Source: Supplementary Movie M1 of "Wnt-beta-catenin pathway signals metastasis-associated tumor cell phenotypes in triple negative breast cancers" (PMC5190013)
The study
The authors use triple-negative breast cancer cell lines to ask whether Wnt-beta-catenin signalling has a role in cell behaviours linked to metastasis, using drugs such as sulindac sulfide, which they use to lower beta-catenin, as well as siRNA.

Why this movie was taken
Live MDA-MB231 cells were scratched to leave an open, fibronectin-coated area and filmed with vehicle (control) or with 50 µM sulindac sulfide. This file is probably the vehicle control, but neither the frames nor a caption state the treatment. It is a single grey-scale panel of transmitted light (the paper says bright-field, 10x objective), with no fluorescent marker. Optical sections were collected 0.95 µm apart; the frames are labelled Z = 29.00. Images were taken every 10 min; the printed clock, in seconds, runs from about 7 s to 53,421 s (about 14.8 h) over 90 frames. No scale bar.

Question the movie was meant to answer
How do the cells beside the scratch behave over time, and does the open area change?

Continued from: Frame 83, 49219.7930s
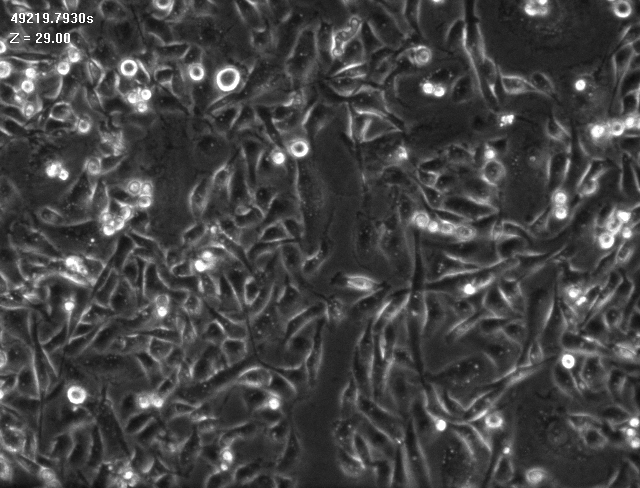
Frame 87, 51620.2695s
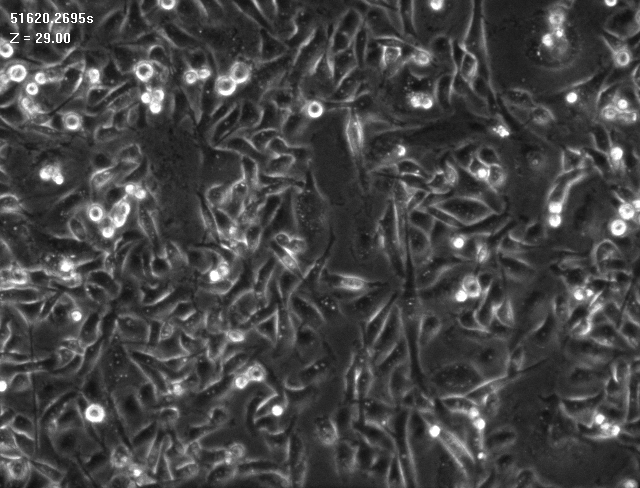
The two fields remain joined at the middle. The right-hand spindle stays stretched across the gap for the full 40 minutes, and its left tip reaches flattened left-hand cells late in this time. Just beneath it, the ruffled left-hand cell and a flat right-hand cell come to lie side by side, so the bridge is several cells and does not rest on the spindle alone, although weak adhesion could still allow it to break. The lower strip narrows fastest, by about half, and an oval cell now sits between its edges. The upper pocket changes less; the jagged edge along its lower end persists, so it is probably a closed patch of bare substrate. The granular left leader broadens again, while the spindle opposite draws up along its margin, probably contracting against its anchored process.

The very large upper-left sphere became two touching cells within ten minutes, which settles the earlier doubt in favour of slow mitosis. Behind the lower left front, a cell rounded within ten minutes and formed a doublet by the end, a likely division. The lobed body near the top dims and spreads, favouring division over death. The row near the right front mostly flattens, supporting daughters among it.

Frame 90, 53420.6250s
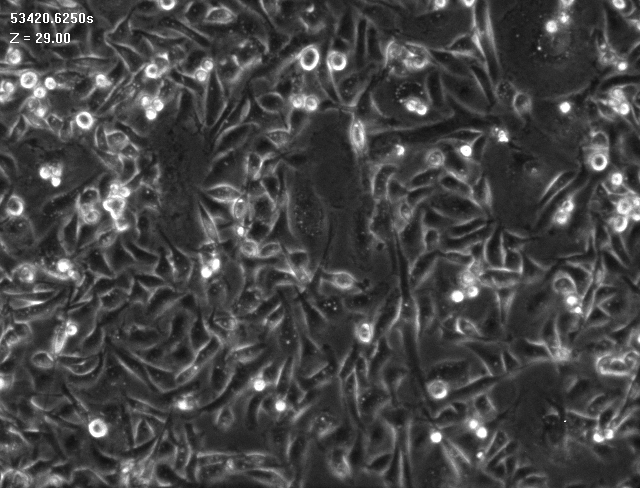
The fields stay joined at the middle even as one cell lets go. In the last 20 minutes the taut spindle shortens and its right end draws back to a blunt tip, so its own contact with the right field is no longer clear, though its left end still meets neighbours. Probably a weak contact or adhesion gave way under contraction. Just beneath it, flattened cells from both sides still lie side by side, so the bridge itself holds. Lower down, only narrow slits remain among cells from both sides, and a cell at their right edge rounds up within ten minutes. The upper pocket stays open. The granular left leader spreads into a broad oval without its body crossing.

The sphere at the pocket's upper edge becomes two within ten minutes, a likely division. The very large upper-left pair and the lower-left doublet flatten, supporting division and re-spreading. Two more cells near the upper front round up abruptly, probably entering mitosis.

Over 14.8 hours, migration has closed most of the strip, with division a later contributor; any sulindac effect needs the comparison movie.

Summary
Scratching frees the border cells of two MDA-MB-231 fields to crawl over fibronectin. Normally, actin-driven protrusion, integrin grip and myosin contraction power this; none is labelled here. Both fronts invaded from the first frames, without a visible lag, closing about a quarter of the strip in two hours and about half by roughly 14,400 s (4 h). From about 13,812 s leaders separated from followers, then regained contact or were replaced, showing loose, remakeable contacts rather than a rigid sheet or permanent escape.

Closure slowed gradually, from about 13% of the starting width per hour in the first two hours to about 3 to 4% per hour after 8.5 h, as much leader movement turned along the margin. The fields nearly met at the top by 36,017 s. Likely contact there by 43,219 s let a small right-hand cell part from its neighbour and end at the left margin by 45,619 s. Contacts at the top and middle followed by 49,220 s; by 53,421 s one bridging spindle had drawn back, but cells beneath it still joined the fields. A likely division at the left front is seen as early as 9,011 s; rounding followed by doublets became conspicuous from about 28,216 s, so division added cells, including just behind the fronts. A few cells probably died. At the end, an upper pocket and narrow slits remained.

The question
The movie answers the question clearly for this field. Cells beside the scratch spread, elongate and crawl into the open area from both sides, rearranging with followers and sometimes dividing. The open area shrinks to about 35% of its starting size at 21,014 s and to a narrow strip, under a tenth, at 43,219 s; only a pocket and slits remain at 53,421 s. Early movement against stationary debris shows that migration drives closure; the later share from division is not measured. The study's wider question is not answered here: treatment is unstated, beta-catenin is unlabelled and no replicate is shown. In the paper's other scratch movie, whose frames also state no treatment, the strip loses only about a fifth of its width in the same time, which fits this file being the control.

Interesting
First, fronts slow and leaders align along the margin before clear contact; the granular leader spreads broadly at 30,616 s and its body never crosses, although its thin lamella appears to reach the opposing cells from about 43,219 s. Unresolved processes might touch even earlier and suppress protrusion, or matrix or culture conditions might limit movement. The behaviour is clear, its cause uncertain. Membrane-labelled, higher-magnification imaging and single-sided scratches could test this.

Second, unusually large cells behave alike at first, then differ. One became at least three lobes by 25,815 s, and by 28,216 s at least one lobe had flattened beside a remaining sphere, which favours multipolar division; another became several lobes at 23,414 s and left the field of view, its fate unknown; a third stayed spherical for over an hour before forming two cells by 51,620 s. Polyploidy with slow, error-prone mitosis is possible, with moderate confidence; extra centrosomes are common in this line in other work [PMC12121739]. Histone and tubulin reporters plus DNA content measurement would test it.

Third, contacts between the fields are quickly exchanged: a follower's tip withdrew by 39,018 s, a right-hand chain cell changed sides by 45,619 s, and the middle spindle's right end drew back by 53,421 s while its neighbours stayed joined. Weak adhesion losing to contraction is plausible, but confidence is low because thin links could be missed. Actin and cadherin reporters, with mild myosin inhibition, would test it.

